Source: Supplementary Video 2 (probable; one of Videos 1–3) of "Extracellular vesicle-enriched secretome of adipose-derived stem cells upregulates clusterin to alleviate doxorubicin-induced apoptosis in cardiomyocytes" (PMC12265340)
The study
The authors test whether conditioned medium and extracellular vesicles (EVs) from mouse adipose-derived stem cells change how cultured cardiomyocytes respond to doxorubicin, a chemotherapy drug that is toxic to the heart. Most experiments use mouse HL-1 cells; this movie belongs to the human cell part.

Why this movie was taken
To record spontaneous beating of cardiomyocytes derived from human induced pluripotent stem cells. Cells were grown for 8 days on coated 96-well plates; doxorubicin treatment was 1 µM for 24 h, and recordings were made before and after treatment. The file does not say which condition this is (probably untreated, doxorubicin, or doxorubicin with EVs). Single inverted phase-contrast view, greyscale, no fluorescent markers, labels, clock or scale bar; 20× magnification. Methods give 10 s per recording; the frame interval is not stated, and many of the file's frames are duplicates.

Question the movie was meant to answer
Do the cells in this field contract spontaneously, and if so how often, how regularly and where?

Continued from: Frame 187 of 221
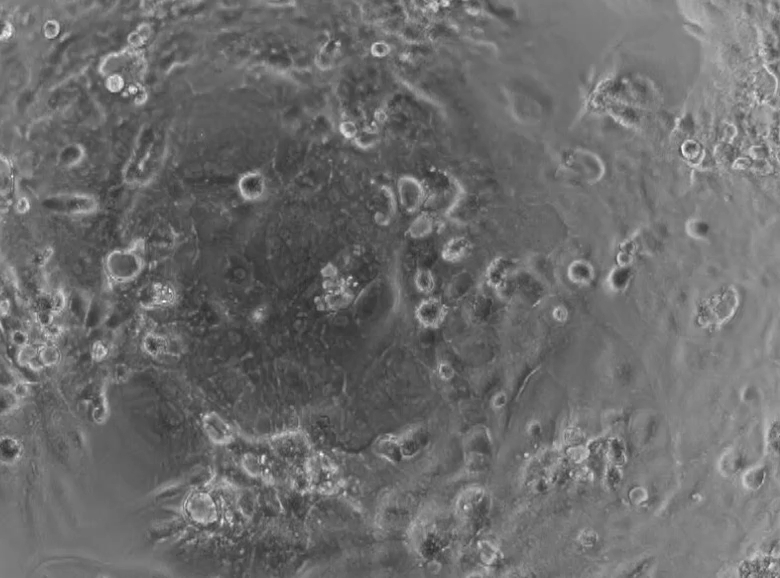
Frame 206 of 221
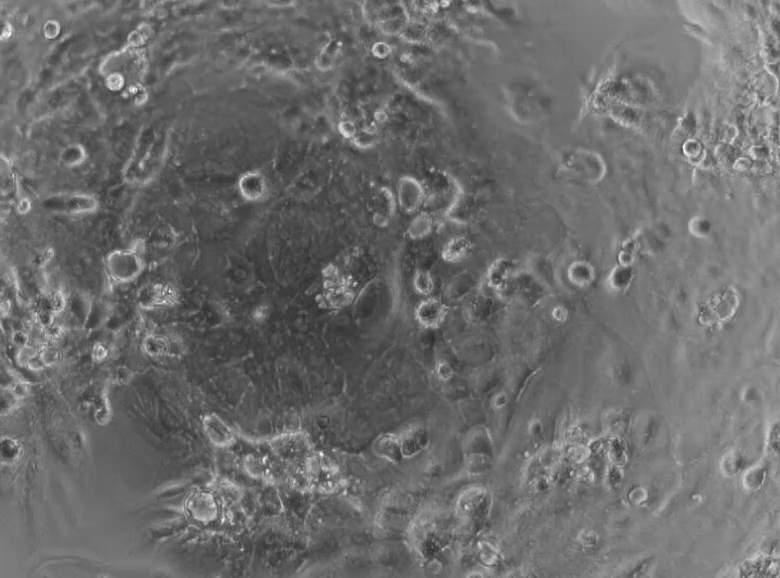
The attached layer completes one beat and begins another. At frame 191 it is pulled: cells beside the smooth stretch stand outward, the clump's large rounded cell has moved up, the thin layer beside the cell-poor gap draws toward the clump and its folds sharpen. At frame 193 the clump's upper edge and the edge cells show the fading second phase, and by frames 197–201 the layer is at rest with its folds faint.

At frame 206 a new contraction appears. The clump draws in on itself, its upper edge moving down and its large rounded cell up; the edge cells step toward the sheet's interior and the granular cell toward them; the far cluster moves away. Calcium release has probably recurred at the same sites after a full recovery.

The two onsets come about 25 and 15 frames after their predecessors. The long gap contains the frozen stretch and the short one follows it, so uneven image capture is a likely cause, although a truly late beat cannot be excluded.

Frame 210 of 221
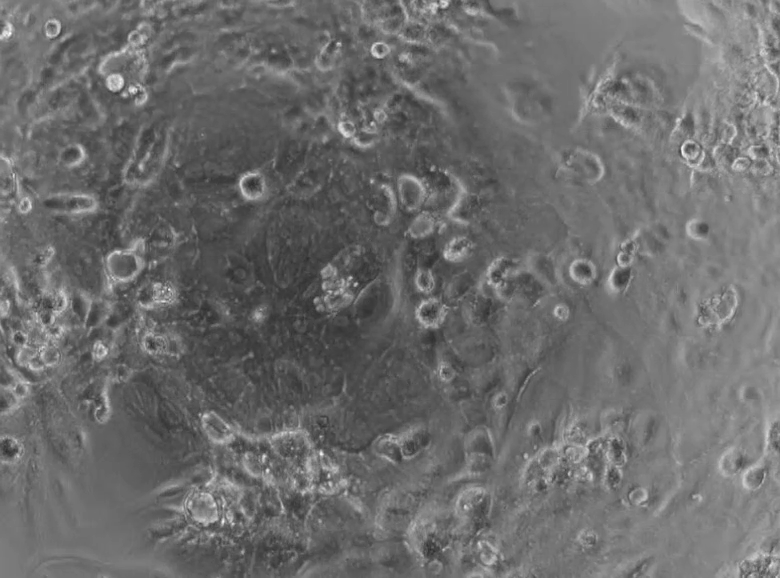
The beat that began at frame 206 passes into its second phase. The clump's upper edge rises past its resting place toward the sheet, its large rounded cell sinks partway back, and the granular cell slips into the sheet's interior. Rounded cells along the central sheet's edge step outward while those across the smooth stretch step back toward them, so that stretch shortens beyond its resting length.

No rest separates this from the first pull, so it is the later half of one beat. The order matches the earlier beats closely, so the same regions probably release first each time, with the smooth stretch following and stretching its neighbours.

Folds beside the cell-poor gap stay crisp through both halves, as expected while the thin layer is still under tension. Repeating the pattern this late suggests that excitability and calcium stores are holding up over the recording. It does not show whether the cells were treated, because treated cells can also beat.

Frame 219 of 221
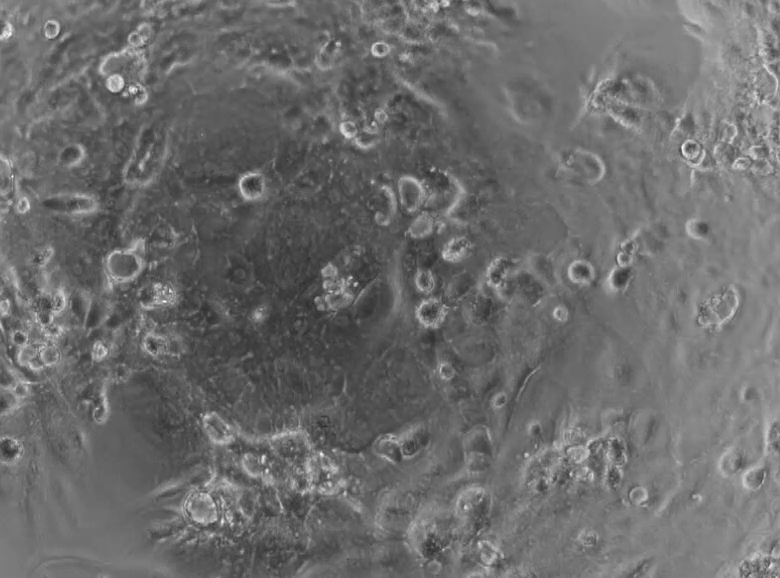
The attached layer relaxes fully and rests. By frame 214 the central sheet's edge cells, the granular cell, the cells across the smooth stretch and the clump's upper edge are almost back in place, and by frame 219 they match their earlier resting positions. Calcium is probably low again and the sarcomeres long.

Folds beside the cell-poor gap fade over the same frames, so they have followed tension through the recording. No new contraction appears, and none is due until about frame 225.

Ten contractions have been seen to begin, one was already under way at the start, and a tail of another was caught at frame 55. From frame 72 onward eight onsets average about 19 frames apart, close to 70 per minute if the file spans 10 seconds. The cells therefore beat spontaneously and nearly regularly, with small movements at recurring sites. Nothing in the field shows whether doxorubicin or EVs affected this rhythm.

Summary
These human iPSC-derived cardiomyocytes form a patchy sheet of thin, attached cells with thicker clumps and many rounded cells on top. In such cells generally, spontaneous depolarisation triggers calcium release, sarcomeres shorten, and SERCA and sodium–calcium exchange then clear the calcium.

The layer contracts repeatedly, with small movements. A beat is in progress at frame 1, and contractions begin by frames 17, 39, 72, 93, 110, 128, 149, 166, 191 and 206; the tail of another is caught at frame 55. Each has two phases. First the clump beside the cell-poor gap, the centre of the sheet and a far cluster draw in, so edge cells move inward and the smooth stretch lengthens. Within about four frames these sites let go and the smooth stretch becomes shorter than at rest. Most movement has reversed within about 8–13 frames, and the layer rests until the next beat. Folds in the thin layer beside the gap sharpen with each beat by about a fifth in contrast and fade at rest. Rounded cells keep their shapes, so they probably ride on the layer. No cell visibly detaches.

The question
The movie answers most of it. The cells contract spontaneously: opposed movements leave and return to the same resting positions in every cycle, which drift cannot do. Motion involves most of the field, strongest in the clump, around the granular cell, in the far cluster and along the gap.

From frame 72 onward eight onsets average about 19 frames apart, near 70 per minute if the file spans 10 seconds. Its 50 distinct images would then be about 0.2 seconds apart. Spacings run from 15 to 25 frames, but images update only about every four frames and the two extremes lie beside a frozen stretch, so the rhythm is probably close to regular. No dropped beat is seen; frames 55–72, where the image freezes and the field jumps, cannot be timed. Sites take part in every beat, but exact synchrony is beyond this sampling. The treatment cannot be inferred; another recording of the set shows motion bursts at a similar spacing.

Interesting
First, each beat has a repeatable order: some sites shorten and release while the smooth stretch shortens later. Excitation in other human stem-cell-derived sheets travels at about 0.2 metres per second (PMC7511828), too fast to explain a lag of this size unless coupling is very poor. Regions may instead differ in shortening and relaxation speed. I am confident of the order and less sure of the cause. Faster imaging with a calcium or voltage dye would separate late activation from slow relaxation.

Second, the smooth stretch is lengthened in the first phase and shortened in the second, so very thin cells there may generate force, or may only transmit it. I am confident of the movement, less so of its source. Calcium imaging, traction-force mapping and troponin T staining of this field would test this; blocking gap junctions would show whether coupling is electrical.

Third, rounded and granular cells stay attached but show no contraction of their own. They may be dying or poorly spread cardiomyocytes, other cells or debris that load the layer. Confidence is moderate that they are passengers and low on identity. Viability dye, annexin V and troponin staining, compared across treatments, would help.

